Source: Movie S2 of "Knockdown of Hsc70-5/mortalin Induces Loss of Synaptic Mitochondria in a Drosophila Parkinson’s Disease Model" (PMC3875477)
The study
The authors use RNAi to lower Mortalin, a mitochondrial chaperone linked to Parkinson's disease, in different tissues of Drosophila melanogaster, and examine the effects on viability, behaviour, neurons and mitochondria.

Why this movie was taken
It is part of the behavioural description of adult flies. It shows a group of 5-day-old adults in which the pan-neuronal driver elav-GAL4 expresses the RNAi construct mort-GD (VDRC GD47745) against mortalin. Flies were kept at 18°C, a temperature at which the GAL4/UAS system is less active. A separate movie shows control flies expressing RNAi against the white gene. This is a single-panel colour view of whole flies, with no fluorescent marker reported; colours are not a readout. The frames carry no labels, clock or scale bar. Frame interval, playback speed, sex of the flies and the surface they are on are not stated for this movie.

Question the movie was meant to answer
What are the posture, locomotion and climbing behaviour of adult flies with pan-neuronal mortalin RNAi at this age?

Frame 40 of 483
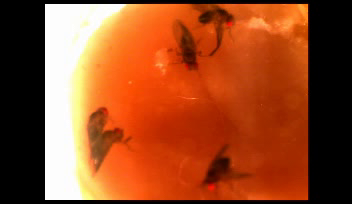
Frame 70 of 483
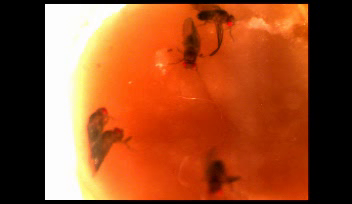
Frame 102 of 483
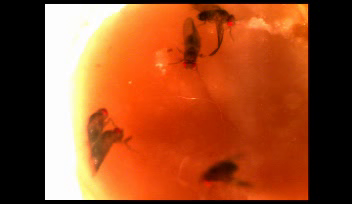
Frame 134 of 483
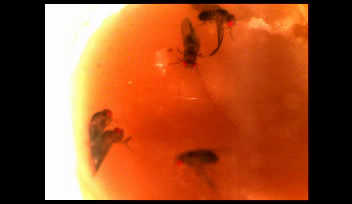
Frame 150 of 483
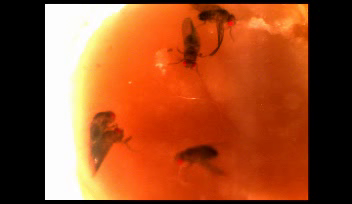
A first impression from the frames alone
The 'two-sided wing splay' may be a fly in profile: folded or raised wings edge-on above, hindlegs below. The notes call this fly's wings splayed on both sides. From about frame 305 to 483 its dark upper edge, paler lower side, single visible eye and the processes emerging on the paler side resemble a side view. The thin line then runs roughly parallel to the abdomen, diverging only slightly, as wings seen edge-on over the back would. The other 'wing' forks into two thin processes (310-407) and ends as a pale, jointed-looking structure from mid-body (483), which suits legs better than a blade. Against this, the same-side process is broad and leaf-like at 40 and 190-229, which suits a wing held out at roughly 50 degrees. The fly may have one wing held out, both slightly raised, or only legs extended. These would implicate different hinge muscles or none, so the central posture claim is less secure than the summary says.

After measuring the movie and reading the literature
Fly seen side-on, probably with one drooped wing
The lowest fly is seen from the side, so its 'splayed wings' are more likely one wing edge-on along the back and one hanging wing mixed with the legs, a posture the paper already shows in a still photograph, although this movie cannot prove it.

The test that would settle this, a veined blade traced to its hinge with six legs counted, cannot be run: veins and hinge are not resolved in any of the 39 image updates of this one fly. What follows is a judgement of likelihood.

The first reader suspected that the 'two-sided wing splay' was an error of viewpoint. The viewpoint part is right. The fly stands in profile or near-profile: usually one eye, a dark back, and legs on one side. The line above the abdomen stays within 13 degrees of the body axis at 9 of 9 sampled times and is 4-6 pixels wide, as an edge-on wing would be. A symmetric splay seen from above is unlikely.

The second part, that the lower process is only hindlegs, is possible but less likely. In 2 of 39 updates (118-124, 126-132) it is a pale paddle 12-16 pixels wide with darker rims. At 134-140 thin lines flank it, and at 190-229 a bent leg lies beside it. Against a wing, the structure tapers to leg width after about frame 262, forks into two by 365, and moves fast at 473-478. An automatic width measure did not decide: it was at least 7 pixels in 18 of 21 intervals before frame 262 and also in 13 of 17 after. On other flies, a hanging blade seen obliquely is 3-6.5 pixels wide and a leg 2.5-7. Width therefore cannot separate wing from leg in most frames, and I lowered the probability of a drooped wing to about 0.70.

Two things keep it ahead. The top fly has a curved, striated blade hanging on its leg side with a thin leg beside it, so 2 of 5 visible flies carry such a process, one less certain. And Figure 3C shows a fly of this genotype from the side with a thin dorsal wing, bare abdomen, and a wing hanging among the legs. The control movie is mostly too blurred to score.

The paper already states that one or both wings were down-turned or held erect. Abnormal wing posture is also reported for Hsc70-5 knockdown in a later paper and for PINK1 flies. What is left is a caution about one fly: 'splayed on both sides' should read 'side view, probably one wing down-turned'. Muscles, nerves and cause were not tested.

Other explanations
1) Legs only, wings folded or both raised, about 0.22. For: late taper and fork, fast movement at 473-478, width overlap; a swept hindleg can blur into a dark-rimmed fan. Against: the paddle holds for 2 successive updates with a fairly sharp body, a leaf shape persists at 150-156, and thin legs flank it. 2) Symmetric two-sided splay seen from above, about 0.05. For: V shape at 40-62 and 190-229. Against: legs on one side, dorsal line within 13 degrees of the axis in 9 of 9. 3) Compression or interlace artefact, about 0.03. For: heavy compression, near-duplicate frames. Against: the process is present in all 39 updates by eye.

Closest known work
Nearest: PMC3875477 (opened; source): same genotype and posture in Figure 3C; a sharp still instead of a movie. Left as new: only the caution that Movie S2 is a side view and cannot by itself show a two-sided splay. PMC8526020 (opened, passages): Hsc70-5 knockdown flies have abnormal wing posture, rescued by Hsc70-5/HSPA9 or autophagy-gene knockdown; differs in RNAi line and conditional expression. PMC10586901 (opened, passages): abnormal wing posture in PINK1-B9 flies with flight muscle degeneration; different gene and tissue. PMC9539844 (title and abstract only): held-down wings on resilin loss, so droop can have a cuticle cause.

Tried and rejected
Automatic width as a wing-versus-leg test: failed, early and late frames overlap and so do a blade and a leg on other flies. The outer-radius split (14 of 21 against 5 of 17) was chosen after seeing the data and is not relied on. Hand profiles close to the body, and of the thin leg at 58-62, were inflated by neighbours. Control wing angles: too blurred. Calling veins on the lower process: near the pixel and compression limit.

